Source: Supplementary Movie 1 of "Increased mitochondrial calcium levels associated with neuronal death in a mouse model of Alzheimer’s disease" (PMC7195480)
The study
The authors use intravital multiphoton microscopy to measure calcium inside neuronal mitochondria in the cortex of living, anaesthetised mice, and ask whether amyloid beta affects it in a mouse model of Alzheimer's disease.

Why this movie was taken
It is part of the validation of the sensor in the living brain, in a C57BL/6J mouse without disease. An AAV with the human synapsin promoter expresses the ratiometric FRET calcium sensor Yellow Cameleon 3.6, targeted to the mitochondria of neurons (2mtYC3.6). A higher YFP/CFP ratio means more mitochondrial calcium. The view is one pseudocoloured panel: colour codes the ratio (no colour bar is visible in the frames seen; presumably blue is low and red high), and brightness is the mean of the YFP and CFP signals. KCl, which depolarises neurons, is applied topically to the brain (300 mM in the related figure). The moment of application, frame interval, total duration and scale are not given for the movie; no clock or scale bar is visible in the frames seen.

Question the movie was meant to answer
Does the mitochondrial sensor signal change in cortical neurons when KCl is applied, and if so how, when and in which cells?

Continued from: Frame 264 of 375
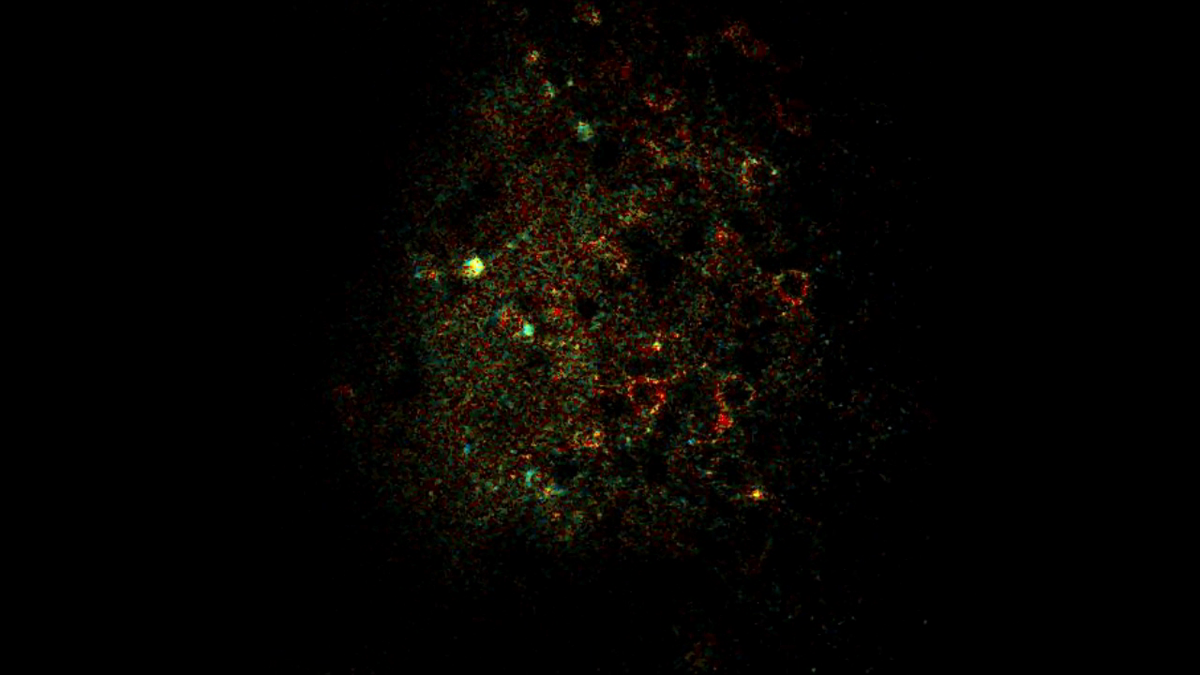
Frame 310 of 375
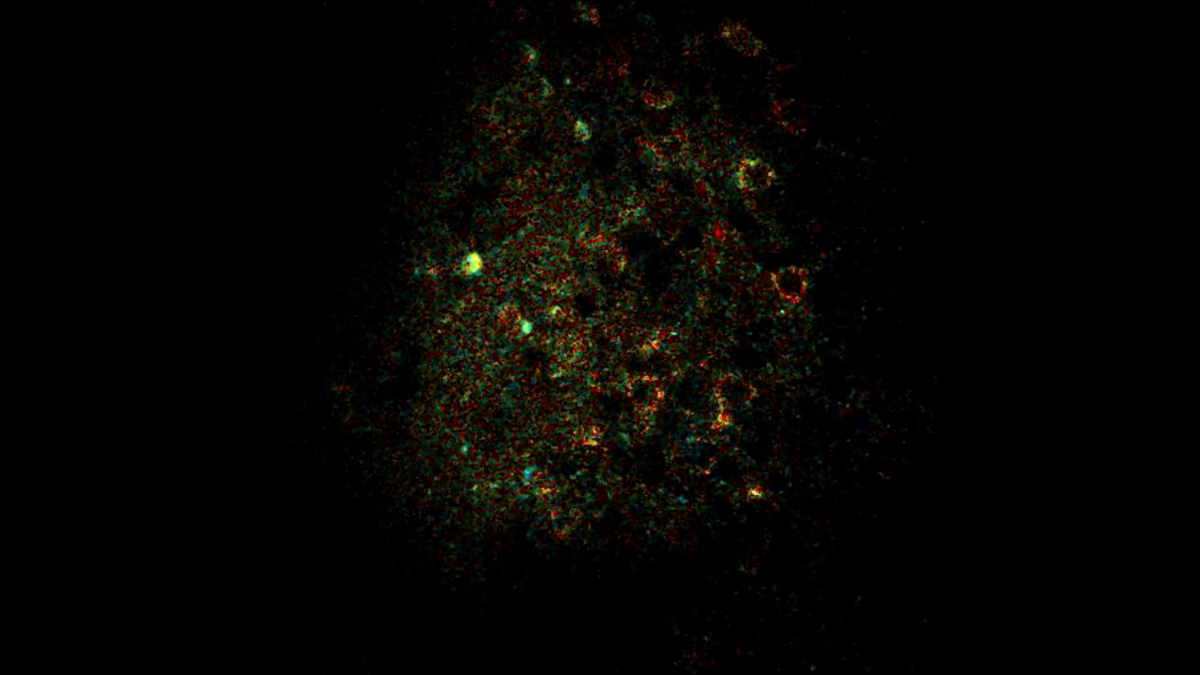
The neurons continue to lower their mitochondrial calcium, and the cell bodies now join the neuropil. The mean 2mtYC3.6 ratio drops further through frame 310, with nearly every part of the tissue taking part while brightness stays level. The central ring, mostly high at frame 264, slips to a mixture with intermediate patches after about frame 286; its neighbour's high-ratio base falls by a similar amount, and a ring near the upper edge also begins to come down. Slow efflux through NCLX would fit, if falling cytosolic calcium now lets extrusion exceed uptake. Both central rings lose some definition by frame 310, so focus drift may contribute to their individual changes, but not easily to a decline shared across the field.

The marginal ring barely joins in and keeps a high ratio. Such differences suggest that each neuron sets its own rate within a tissue-wide recovery. No front of falling ratio crosses the field, unlike the loading. The upper very bright body moves slightly lower, and the compact body shows no clear trend. Most labelled mitochondria remain far above their resting ratio.

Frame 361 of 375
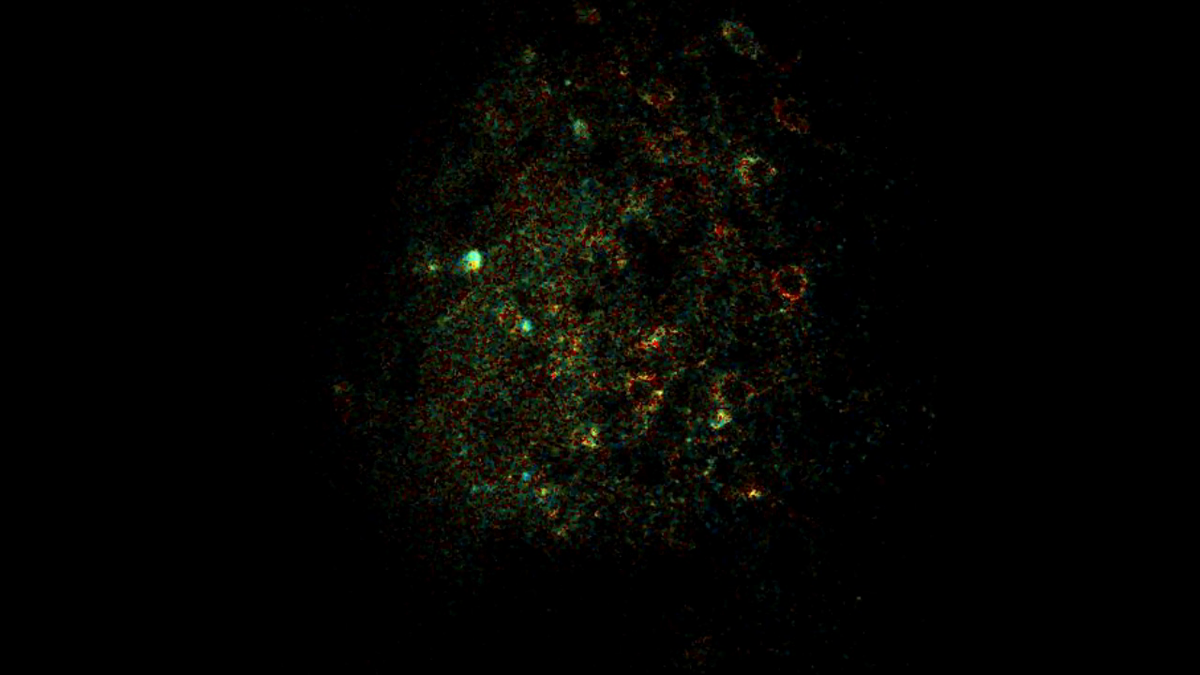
The tissue-wide recovery of mitochondrial calcium continues, and neurons now differ clearly in how fast they take part. The base of the central ring's neighbour stays mostly high through about frame 345, then falls to intermediate 2mtYC3.6 ratios by frames 346–361. The ring near the upper edge descends more gradually over the whole stretch and ends about as low. The neuropil keeps sliding toward low-to-intermediate values image after image, so its lower look at frame 361 is part of a sustained fall. The upper very bright body drops mainly in the last image, which is too little to call recovery.

The marginal ring keeps its high ratio and sharp outline, which argues against a uniform change in detection. The central ring remains mixed and nearly level. NCLX efflux probably now exceeds uptake in most places, while some cells still have more calcium entering or weaker extrusion. Mitochondria moving through focus could contribute to single-cell differences. The tissue dims slightly again, and the ratio is still far from rest.

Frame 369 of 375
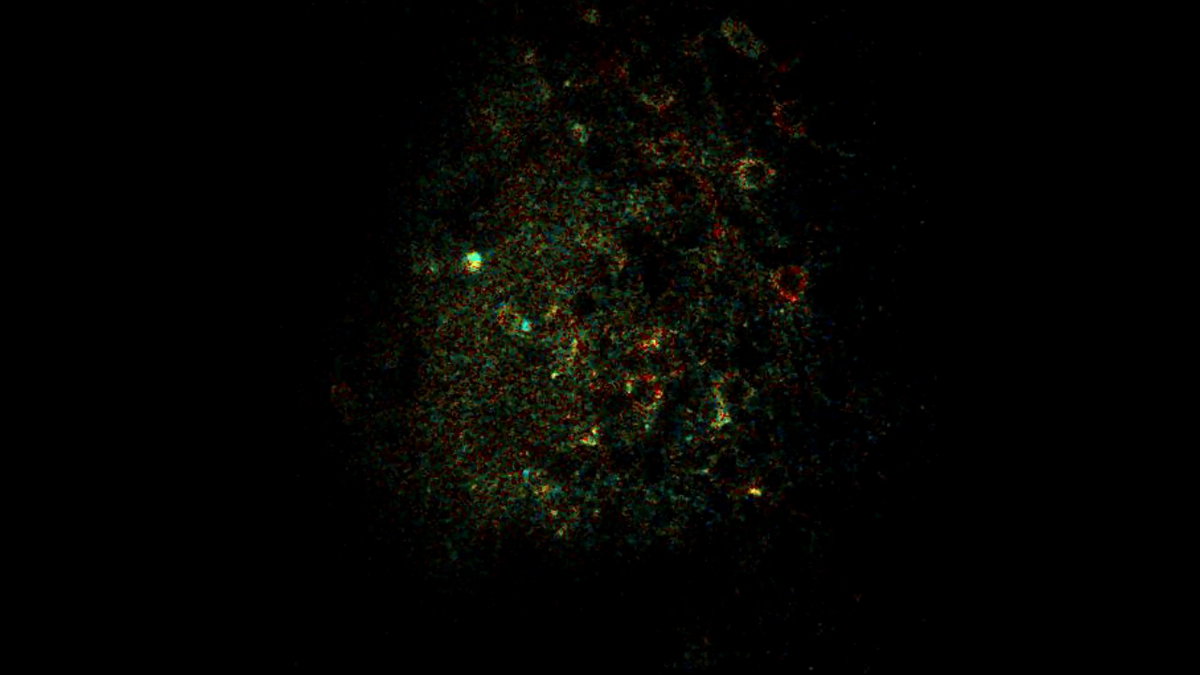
The neurons end the movie only partly recovered. The one new image in this stretch changes little: the mean 2mtYC3.6 ratio holds at the lower level it had reached, and so does the neuropil. The central ring's neighbour keeps its fall: its base stays intermediate at frame 369, and much of the rest of its outline now has low-to-intermediate ratios. Calcium efflux, probably through NCLX, therefore seems to be keeping its lead over uptake in this cell.

Other cells have released less. The marginal ring remains high. The central ring is still mixed, with its outline breaking up, and its average barely moves. The upper very bright body returns partway from its dip at frame 361, so that dip was largely flicker on a slow, small decline.

So far, a fast, sweeping rise in mitochondrial calcium has been followed by a long plateau and then a slow decline across the tissue that has undone only about a quarter of the rise on the uncalibrated colour scale. Brightness, which fell with the wave, has recovered only partly. Whether the cells still loaded are injured cannot be told from this signal.

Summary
Cortical neurons use their mitochondria to absorb calcium that enters during depolarisation. In other work, the uniporter carries it quickly into the matrix and NCLX returns it 10–100 times more slowly (PMC8172942). 2mtYC3.6 reports the matrix level: at rest (frames 1–38), perinuclear rings and neuropil keep a low ratio. The ratio first rises at one edge in the image shown from frame 39. A front then crosses the tissue in three acquired images: it is oblique at mid-field in frames 46–53, has passed most cells by 54, and all by 61. Somata lag the neuropil at the front but catch up by the next image. The ratio then creeps up to a broad maximum near frames 136–174. From about frame 200 it declines slowly across the tissue, neuropil before most somata, and about a quarter of the rise on the colour scale is undone by frame 369. The tissue dims as the front passes, to about 30% of its resting brightness near frame 136, then brightens to about half by frame 256.

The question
The movie answers this largely, for one animal. The sensor signal clearly changes: the ratio rises in nearly all visible labelled somata and the neuropil, in spatial order and to different degrees. A small pair of spots and the very bright bodies rise least. The rise lasts, and recovery is tissue-wide but partial, with cells differing: the central ring's neighbour and an upper-edge ring fall clearly by frames 346–369, while a marginal ring stays high. The movie cannot give latency or speed: each image is held for about 7–8 frames, the interval is unknown, and the KCl label appears only at frame 41, after the first shift. Without a colour bar, the ratio's direction is presumed and its size uncalibrated. With no vehicle control, KCl as the cause is likely but unproven.

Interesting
1. Mitochondrial loading advances as a front (frames 39–61). This probably reflects spreading depolarisation, although three images cannot exclude diffusing potassium. I am confident of the front, moderately of its cause. Record the DC potential with faster, timed imaging, and block NMDA receptors with MK-801.

2. Loading is fast and spreads as a front, but release is slow and has none. It begins near frame 200, before the label disappears at 250, and neighbouring neurons diverge. Slow extrusion, continuing calcium entry or injury could hold the plateau. I am fairly confident of the shared decline, less so of single cells because focus drifts. Image z-stacks with cytosolic calcium and a membrane-potential dye, and inhibit NCLX.

3. Dimming travels with the wave and then partly reverses while the ratio stays high. Bleaching alone cannot do this, and the tissue pattern is too stable across the wave for a sudden focus loss. Swelling, blood flow and intracellular acidification all accompany spreading depolarisation (PMC6734429). Acidification should lower YFP and oppose the ratio rise, though altered energy transfer may also affect brightness. The time course is clear, the cause open. Use a calcium-insensitive sensor, a matrix pH probe and a vessel dye.

